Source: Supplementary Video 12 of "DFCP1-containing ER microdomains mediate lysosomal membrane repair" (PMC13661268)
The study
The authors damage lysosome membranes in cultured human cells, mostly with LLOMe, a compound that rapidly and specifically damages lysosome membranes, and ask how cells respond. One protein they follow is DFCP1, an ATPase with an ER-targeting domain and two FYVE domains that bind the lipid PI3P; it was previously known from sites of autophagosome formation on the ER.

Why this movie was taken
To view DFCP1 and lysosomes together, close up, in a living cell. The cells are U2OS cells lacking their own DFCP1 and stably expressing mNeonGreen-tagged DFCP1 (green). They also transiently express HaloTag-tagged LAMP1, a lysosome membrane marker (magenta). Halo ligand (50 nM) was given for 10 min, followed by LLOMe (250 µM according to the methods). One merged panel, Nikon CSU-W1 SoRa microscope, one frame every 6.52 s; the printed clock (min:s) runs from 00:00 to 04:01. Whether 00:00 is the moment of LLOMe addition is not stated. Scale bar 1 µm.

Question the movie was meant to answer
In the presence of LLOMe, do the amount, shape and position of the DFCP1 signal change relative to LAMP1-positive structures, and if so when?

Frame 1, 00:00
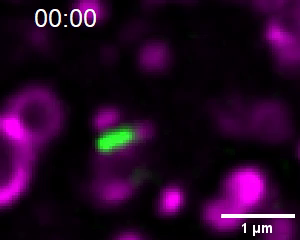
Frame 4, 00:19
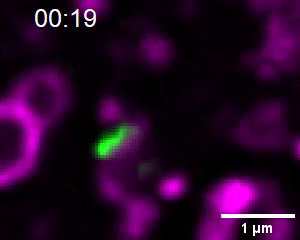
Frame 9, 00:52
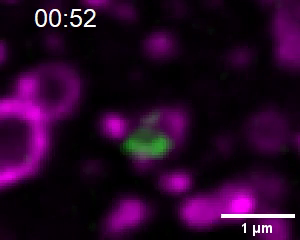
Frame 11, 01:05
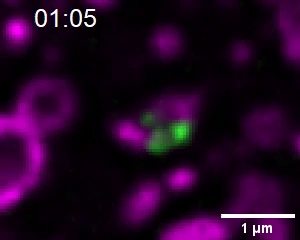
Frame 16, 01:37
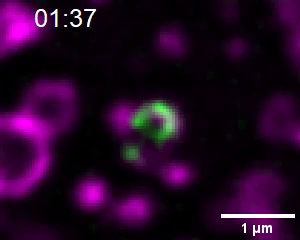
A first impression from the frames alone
The first DFCP1 domain may begin as a filled disc and hollow into an annulus, not just turn to reveal a ring that was already there. Seen: from 00:00 to 00:39 the edge-on DFCP1 rod is bright along its whole length, with at most one end brighter. At 00:45 it becomes a broad, largely filled patch. The next edge-on view, at 01:11, has two bright poles and a weaker middle, and a clear dark centre appears at 01:31. Later edge-on or oblique views (03:09, 03:41, 04:01) are also pole-bright. Established geometry: a thin sectioned ring seen edge-on should be brightest at its poles, while a filled disc should be more even. Inference: DFCP1 may clear from, or be displaced from, the middle of the domain between about 00:39 and 01:31, as the rim widens from about 0.5 to 0.75 µm. The notes explain the rod-to-ring change mainly by tilt and did not compare edge-on profiles. Caveat: the early rod is clipped by the display, which can hide bright poles, and blur can fill a small ring's hole.

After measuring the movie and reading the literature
A repair patch may open into a ring
On one lysosome-like structure in a cell given a lysosome-damaging drug, a patch of the protein DFCP1 shows no clear hole up to about 65 s on the movie clock and a clear ring at about 90 s, but tilt, focus and a saturated display mean we cannot say whether it was really filled at first.

The tests that would settle this, unclipped profiles and fast z-stacks of many sites, cannot be run on an 8-bit movie of one domain, and my best substitute failed its control. DFCP1 marks ER patches that form beside damaged lysosomes. The first reader suggested that one patch starts as a filled disc and hollows, rather than being a ring that only turns.

The early evidence does not hold. The rod from 00:00 to 00:39 is saturated in 7 of 7 frames, and small rings matched to its size mostly look as even as discs once clipped. Frame 4, least clipped, lacks a second pole, but its one-sided gradient could hide one.

The later evidence is suggestive. From 00:45 to 01:31 the centre-to-flank ratio falls in 6 of 7 steps, from 1.03 to 0.07. A matched thin ring should give about 0.1-0.4 in frames 8-10 and a disc about 1. However, the same comparison also under-reads rings in 4 of 5 later frames, and the excess in frame 14 overlaps that in frames 8-10. Disc and annulus fits tie through frame 10, then the disc is worse from frame 12; a flexible ring slightly wins in frames 8-9. An enclosed hole appears in frame 13, is lost in 14, and is present in 13 of 13 frames from 15 to 27, but in 0 of 7 tilted frames 31-37. The one firm change is growth, from about 0.55 to 0.8 µm. So turning alone is not the whole story.

Of four other movies opened, one (SEC61beta) has a rod, a patch and an open ring by 79 s, but is already two-humped at 42.6 and 54.8 s. Lattice-SIM shows two-lobed and V-shaped young domains rather than discs. The PI3P-probe movies are too coarse.

My reading, about 40%: a compact young domain grows and opens into a ring while the lysosome turns. A pre-existing turning ring (30%) and a curved cap in one optical section (20%) remain live. Whether the centre loses DFCP1 is untested.

The paper describes puncta becoming larger, omegasome-like structures that encircle parts of lysosomes, without analysing filling in the passages read; its figure images could not be opened. In starved cells of the same type a DFCP1 spot is already known to grow into a ring with a visible lumen (PMC10329651; also PMC9562894). At most this is one lysosome-damage case of that behaviour.

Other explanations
(1) A ring already there that only turns, its hole hidden by blur, clipping or motion during exposure (about 30%). For: the long axis swings between frames 4 and 9; simulated small edge-on rings look flat once clipped; flexible ring fit in frames 8-9; later tilted rings also show no enclosed hole, 0 of 7; the dip test under-reads rings. Against: frames 9-10 are broader on the short axis (SD 6.4, 5.9 px) than frame 12 (5.1) yet dip less; the structure grows, so turning alone is not enough.
(2) One optical section through a curved cap: crown filled, lower section ring (about 20%; inference). For: frame 9 is dim (peak 165), as with a focus change; the paper describes partial encirclement. Against: the enclosed hole then lasts 13 of 13 frames (about 78 s) and the rim enlarges.
(3) Arc or lobe elements bending and joining, or merger with the dim second spot (about 10%). For: the spot abuts in frames 8-16; lattice-SIM young domains are two-lobed bars and V-shaped patches, not even discs; SEC61beta domain has side lobes. Against: not followed as a joining event here.
(4) Display artefact alone explains the even rod, not the frame 9-15 trend.

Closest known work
Nearest: PMC10329651 (opened, passages): live mNG-DFCP1 in U2OS DFCP1-KO cells under starvation; a de novo spot grows and forms a ring-like structure, and a visible lumen marks maturation. Same protein, tag, cell type and order; differs in stimulus and cargo. Left as new: at most the same order at a LAMP1-positive structure in LLOMe, in one domain; central clearance would be new but is unproved. PMC9562894 (opened): states that punctate DFCP1 ER subdomains expand into circular omegasomes. PMC13661268 (source, opened). PMC13328759 (opened, keyword passages): VPS13C repair, ring-like ER wrapping around bead-containing lysosomes, no DFCP1 passage returned. PMC11555699 (opened, keyword passages): review, nothing closer. PMC12081312 not opened (abstract only).

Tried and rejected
Rod profiles as proof of a disc: clipped. Dip against moment-matched ring as proof for frames 8-10: control failed in 4 of 5 ring frames. Second-order fits: a disc can mimic frame 12's two poles. Calibration in a check: simulated misfit (rms 2-5) is lighter than the real one (8-19), so it overstates discrimination. Lattice-SIM as a clean test: rendered view, 119 of 180 steps near-duplicates, young domains two-lobed. SEC61beta intensities: overlay clips and the measured component can merge side lobes, so the roughly fivefold rise is only indicative. Total signal as a clearance test: clipping and focus. Videos 4 and 6: too coarse. Not run: moment-matched simulation for frame 11; raw 16-bit or z-stack data are unavailable.

